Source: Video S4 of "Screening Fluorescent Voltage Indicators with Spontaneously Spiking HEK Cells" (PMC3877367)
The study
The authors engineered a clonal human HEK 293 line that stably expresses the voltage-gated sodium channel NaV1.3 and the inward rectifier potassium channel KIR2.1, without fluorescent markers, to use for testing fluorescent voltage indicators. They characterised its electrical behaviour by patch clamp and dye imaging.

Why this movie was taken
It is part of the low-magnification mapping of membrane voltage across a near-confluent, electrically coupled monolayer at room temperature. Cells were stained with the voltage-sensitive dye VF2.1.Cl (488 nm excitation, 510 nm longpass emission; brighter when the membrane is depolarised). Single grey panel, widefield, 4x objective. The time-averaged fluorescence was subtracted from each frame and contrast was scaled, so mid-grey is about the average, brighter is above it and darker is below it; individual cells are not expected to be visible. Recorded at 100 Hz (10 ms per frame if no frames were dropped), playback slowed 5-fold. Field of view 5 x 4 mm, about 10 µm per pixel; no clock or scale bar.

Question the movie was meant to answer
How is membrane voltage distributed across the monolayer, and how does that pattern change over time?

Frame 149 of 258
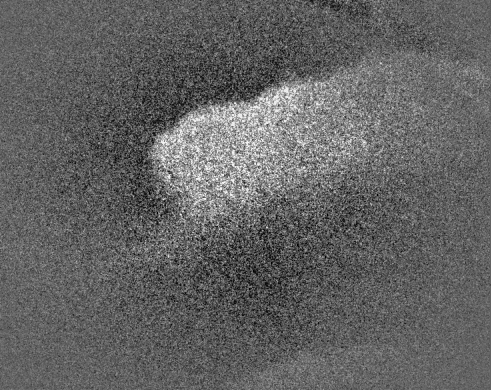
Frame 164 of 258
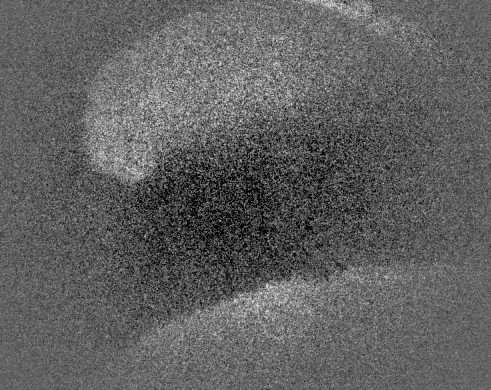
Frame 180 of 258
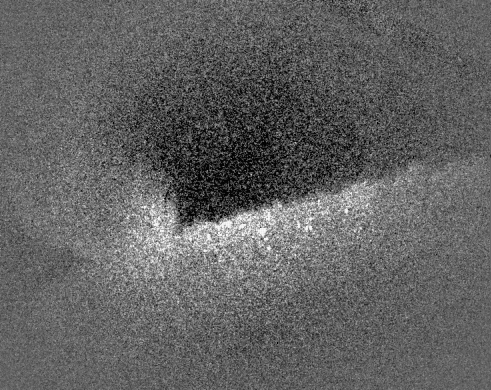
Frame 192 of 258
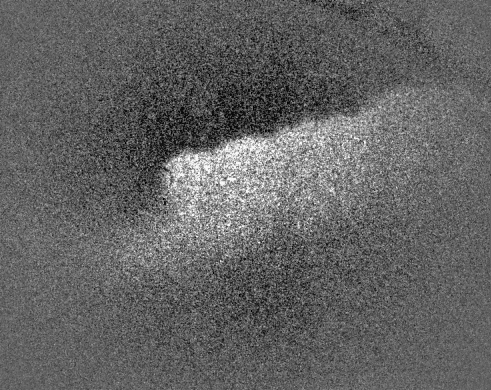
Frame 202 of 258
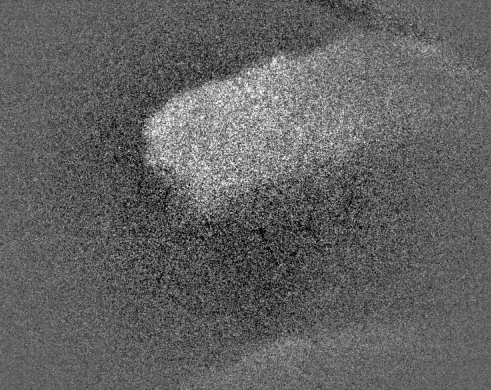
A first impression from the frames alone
A thin dark line at the core appears during the recording, although average subtraction should hide any static structure. Seen: a line about 0.3 mm long and a few tens of µm wide at most. It is hinted at around frame 147, can be traced at frames 177-199 (earlier than my notes said), and is clear at 228-250. It is darker than mid-grey when its neighbours are depolarised (234, 235, 245) and still traceable when they have repolarised (250, 257). The band's free end and the stalled inner edge of the arm both lie within about 0.1 mm of it. Logic: the time average was subtracted from each frame, so a fixed crack or fibre should vanish, and a silent object should look mid-grey. A line darker than its own mean late in the movie means its fluorescence fell, or something moved, during 2.6 s. A small bright fleck at nearly the same place in frame 15 would fit a reversed contrast early on, but it is a single noisy frame. Inference: a gap or retracting cell border may be opening where excitation turns every cycle, or a fibre may be shifting. The free end is already held there before the line is clear, so any anchor either came first or is only part of the cause.

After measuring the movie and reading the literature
Fading fibre-like line beside the spiral's centre
The dark line near the spiral's centre is one end of a stationary S-shaped feature about 1.4 mm long that steadily loses fluorescence during the clip, most likely a bleaching fibre rather than a gap opening in the cell sheet, although its cause cannot be tested without raw images.

What cannot be tested comes first: without unsubtracted or bright-field images, nobody can say from this file what the line is made of. What can be measured is how it behaves.

The reader saw something real. Averaging shows that the short line is the lower end of a smooth S about 1.4 mm long. It darkens relative to its surroundings in all five segments, at every one of four steps between the five rotations, though a finer window shows one segment pausing. So the reader was right that fluorescence fell.

The proposed causes fare less well. A shifting fibre should leave a bright partner; none appears, and the darkening stays in place to within 0.4 pixel in the three sharp segments tested, although increments from single rotations are noisier. Field drift is 0.02 pixel. A gap opening between cells should reduce the voltage signal as well as the brightness. At the lower end, where brightness falls most, the voltage signal does not change detectably; in one of five segments, the middle, it weakens slightly.

Was the object there before? In three of five segments the voltage signal is already reduced in the first two rotations. The top is borderline, and the lower end, the part the reader noticed, shows no deficit. Prior presence is therefore shown for most of the S and only inferred for that end, by continuity.

The best account, at about 60%, is a fluorescent fibre bleaching in the laser. The fading slows slightly and the profile broadens in the middle, as a fibre leaving focus would. Against it, most other changing spots brighten (9 of 12), and the gain deficit needs an additional cause. A cell-poor seam is the main rival. Subtraction failed to hide the feature because its brightness was not constant and the baseline was not this clip's average.

Does it hold the spiral? The core stays within one pixel in five of five rotations, about 75 µm from the line, closer than about 97% of the sampled area. This is one spiral, tested after the fact. Where conduction could be checked, two of five segments, the wave crosses without a step. Video S2's core was also stationary, with no visible line at coarse resolution.

The paper does not mention the line, and Figures 2 and 3 do not show it. It says centres did not appear associated with defects. Anchoring to heterogeneities is well established. I rate the finding low: a real feature, probably debris.

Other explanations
(1) Pre-existing scratch, fold or cell-poor seam with bleaching dye, ~23%. For: early gain deficit in 3 of 5 segments. Against: varying sharpness; no activation-delay step at the arc or top (1.67 and 1.01 frames per 8 px, neighbours 1.3-2.0 and 0.7-1.2). The middle, bend and lower end are too near the core to test.
(2) Gap opening during the clip, ~6%. Against: at the reader's lower end, gain did not fall (+0.011, control ±0.034) while brightness fell most. For: slight deepening in 1 of 5 (middle). A narrow gap could remain below detection.
(3) Fibre shifting, ~4%. Against: stable cumulative position and no bright partner. For: noisy increments up to 1.8 px.
(4) Illumination change, ~4%: fringes do drift here and in S1, but as arcs unlike this line.
(5) Stage or focus drift, ~3%: field drift 0.02 px; independent-frame test r<0.05. An initial joint fit gave r about 0.25 in favour of focus change, not reproduced.

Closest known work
Nearest by biology: PMC6195347 (opened, passages): spirals anchored to and dragged by heterogeneities in atrial cell monolayers, and reviews anchoring to small obstacles. Same idea of a core held by a heterogeneity; differs in cells, and anchoring there is deliberately tested. PMC5552747 (opened, passages): free and obstacle-anchored spirals in cardiomyocyte sheets; its line defects are alternans nodal lines, not fading objects. Nearest by optics: PMC9373304 (opened, passages): bleaching kinetics used to separate dye from autofluorescence. PMC3877367 (source, opened): no mention of the line. PMC9524168 (search listing only): simulations with anchoring heterogeneities. Left as new: only that this public clip contains a fading line near its core; no new principle.

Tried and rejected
Focus change from a joint fit was not reproduced with independent frames. Bright flanks in that fit came from the smoothed regressor; raw differences have none. An automatic skeleton had spurious branches and was replaced by a fitted centreline. My first report pooled arc and middle and implied the whole object had an early gain deficit; segment by segment it holds in 3 of 5 and not at the reader's lower end. Cause of the 9 brightening spots was not tested.

